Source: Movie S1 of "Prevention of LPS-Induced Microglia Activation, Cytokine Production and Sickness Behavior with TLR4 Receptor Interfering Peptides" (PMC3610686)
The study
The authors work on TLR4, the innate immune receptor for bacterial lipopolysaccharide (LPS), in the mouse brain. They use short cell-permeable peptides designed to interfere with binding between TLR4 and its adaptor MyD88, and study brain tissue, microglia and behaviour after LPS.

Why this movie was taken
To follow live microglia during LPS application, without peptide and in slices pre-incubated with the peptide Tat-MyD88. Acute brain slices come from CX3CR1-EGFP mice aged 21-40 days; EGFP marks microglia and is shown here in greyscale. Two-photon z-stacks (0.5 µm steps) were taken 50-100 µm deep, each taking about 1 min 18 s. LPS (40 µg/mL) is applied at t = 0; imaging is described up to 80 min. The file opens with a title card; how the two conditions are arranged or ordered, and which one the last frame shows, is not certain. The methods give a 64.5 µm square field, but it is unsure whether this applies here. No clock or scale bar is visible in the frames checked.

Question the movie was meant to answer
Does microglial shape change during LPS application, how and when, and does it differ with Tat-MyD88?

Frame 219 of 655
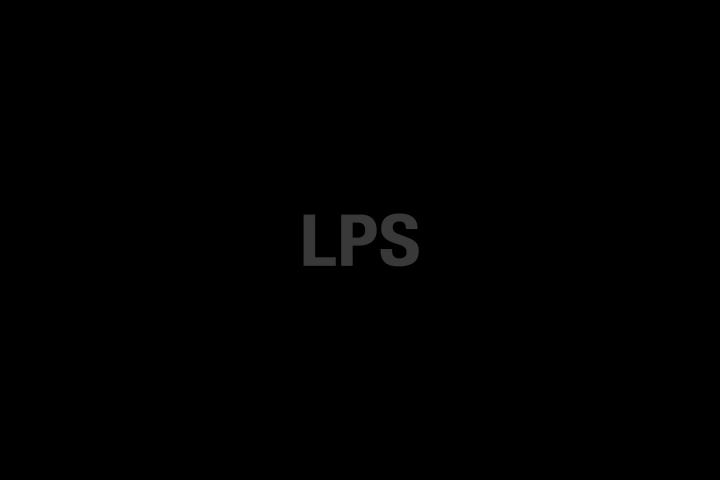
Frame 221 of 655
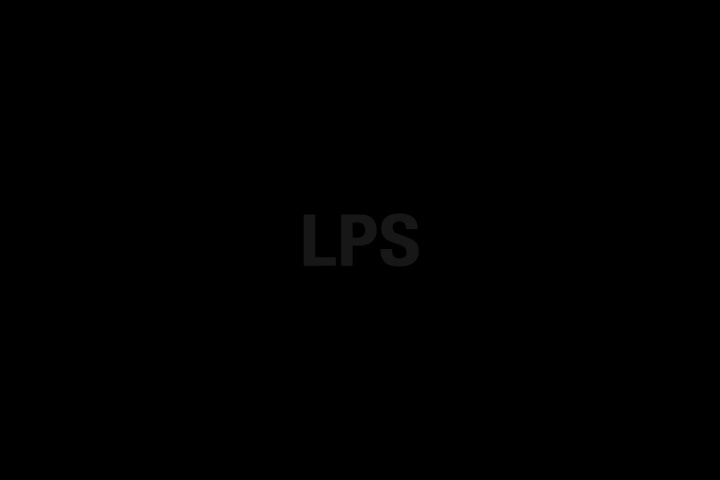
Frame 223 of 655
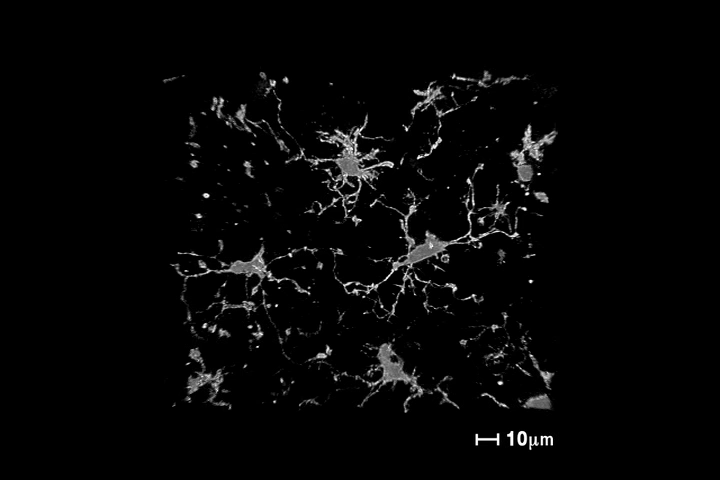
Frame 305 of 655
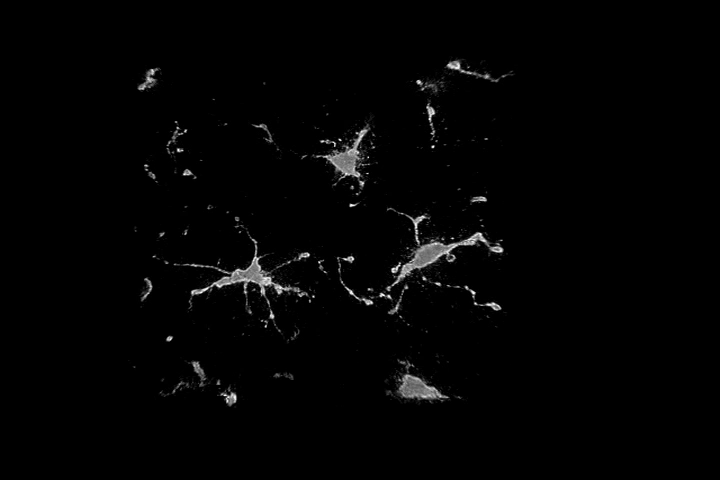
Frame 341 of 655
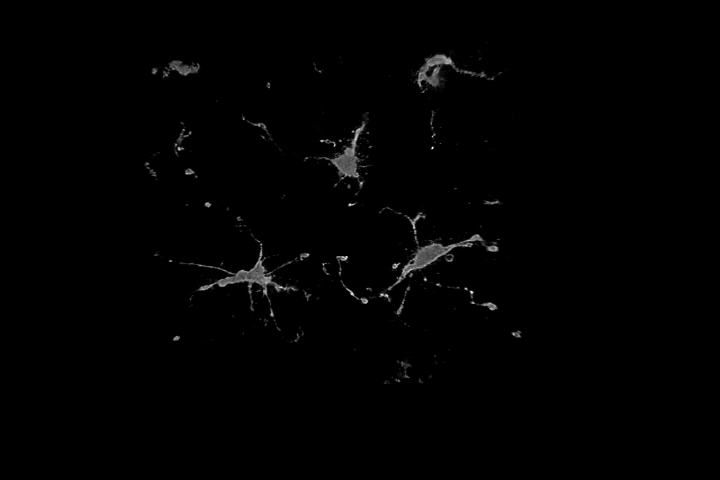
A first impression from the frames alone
A branch seems to break up in place, leaving a bulb-ended distal piece instead of retracting to the soma. Seen: at frames 223-261 the central cell has a nearly continuous process that loops toward the left cell. From frame 299 the distal curve lies along much the same path with a bulb at each end, while gaps separate it from the soma. Branches on the lower right of this cell also become strings of beads. True retraction should shorten a branch from its tip inward, but here the far part persists while the link is lost. Inference: a cytoskeletal collapse or beading, possibly severing, which would be a different route to simplification from active withdrawal. A connecting neck thinned below the display threshold would look alike.

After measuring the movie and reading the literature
Microglial branch turns to beads in place
In one mouse brain slice given bacterial lipopolysaccharide, two of four measured branches of a single microglial cell become swellings joined by very faint necks, and the longer one stays in place at full length; the film cannot show whether it is really cut or why this happens.

What cannot be decided comes first. Whether the branch was cut needs raw stacks or bleaching; why it changed needs an untreated slice and a viability marker. None is available. The finding rests on one cell in one slice.

Microglia in the LPS slice start with fine, restless branches. The central cell's long left-going branch keeps its length: 149-158 px from tip to soma before frame 299 and 156-166 px after. Its distal part stays about as bright relative to the soma. What weakens is the link. The dimmest point on the best route to the soma is 0.30-0.84 of soma brightness up to 283, 0.15 at 291 and 0.05-0.17 later. The change begins at 291, before an 8-10 px jump of the field, so that jump alone does not explain it.

I then applied one test to four branches of this cell. Two lose their link almost fully, one falls partly (0.50-1.05 to 0.30-0.53), one does not change. The unchanged branch argues against simple dimming. The lower-right branch was already weak at the first image, so its fall is less clean. On the traced left path the minimum falls less, 0.22-0.65 to 0.11-0.21. The same test on a second LPS cell failed, so repetition between cells is unknown.

Severing is not shown. Beads bridge the gap in Figure 3A at 80 min. Apparently loose branch pieces make up 34-74% of branch area in the peptide clip and are visible in Figure 3B. Thus a gap in this rendering says little. A bulb-like far tip was there from the start.

The three scored LPS cells also change less from one image to the next: 0.39-0.62 before and 0.17-0.23 after, against 0.36-0.47 in three peptide cells. I first took this for near-arrest. Over five images, however, turnover is 0.62-0.87 after and 0.69-0.99 before. So short-term change slows, uneven sampling may contribute, and no arrest is claimed.

The paper describes branch loss and amoeboid shape and reports no scanning damage. It does not name beads or bulbs in the passages read, though Figure 3A shows them. Beaded, fragmented microglial processes are known as dystrophy in fixed tissue after ethanol and in Alzheimer hippocampus, where fragmentation may be only redistributed marker.

I conclude: observation confirmed, beading in place likely for this branch, severing and cause untested. What remains new is a live sequence in one cell, of modest interest.

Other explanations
1. True severing: about 10%. For: final link 0.05 of soma in the left branch, 0.00 in the lower-right. Against: display background is clipped to zero (a check levels), beads bridge the gap, and unlinked pieces are ordinary in this rendering: 34-74% of branch area in the peptide clip at the lowest threshold.
2. Display, depth drift or clipping as the main cause of the faint necks: about 20%. For: signal falls 6.5 to 1.9, 8-10 px jump at 299, flat cut edge on the far tip at 339. Against: the right branch and distal piece stay bright; onset precedes the jump.
3. Ordinary tip-inward retraction of this branch: under 5%; length is unchanged.
4. Piece belongs to the left cell: under 5%; it is joined to the central cell before 283 and separate from the left cell's tip in Fig. 3A at 0 min.
5. Failing or stressed cells as the upstream cause of beading: compatible with the best explanation, about 50%, untested.

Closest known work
Nearest: PMC7439004 (opened at passages), fixed rat tissue after binge ethanol: microglia with beaded, fragmented processes, called dystrophy. Same form; fixed, no live order of events, no LPS.
PMC5106501 (opened at passages), human Alzheimer hippocampus: beading with spheroids and fragmentation, with the warning that fragmentation may be marker redistribution. Same form and caveat.
PMC11576292 (opened at passages): acute CX3CR1-EGFP slices with LPS, mitochondrial potential changes and process retraction; no beading in passages read.
PMC11208608 (opened at passages): acute slicing alone causes process retraction.
PMC7096448 (opened at passages): mTOR block in aglycemia gives retraction and less motility.
Left as new: only a live sequence, in one cell, of a branch beading in place during LPS. Ten word-based searches allow no claim of priority.

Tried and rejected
Whole-image registration failed at 291-299; cells were aligned separately. Coefficient of variation along the branch did not separate early from late. Unlinked area fraction was not specific, high in the peptide clip from the start. Peak-linking score had soma-centre errors; in the left LPS cell it did not fall. Branch-by-branch link test on the left LPS cell failed because its soma point missed the soma (relative values far above 1), so it says nothing about repetition. My first wording, that the cells nearly stop moving, was withdrawn after the lag test: at five images turnover is 0.78/0.62/0.87, close to 0.69/0.90/0.99 before, and one peptide pair is as low as 0.16. Minutes were not assigned: no clock, unequal image numbers.

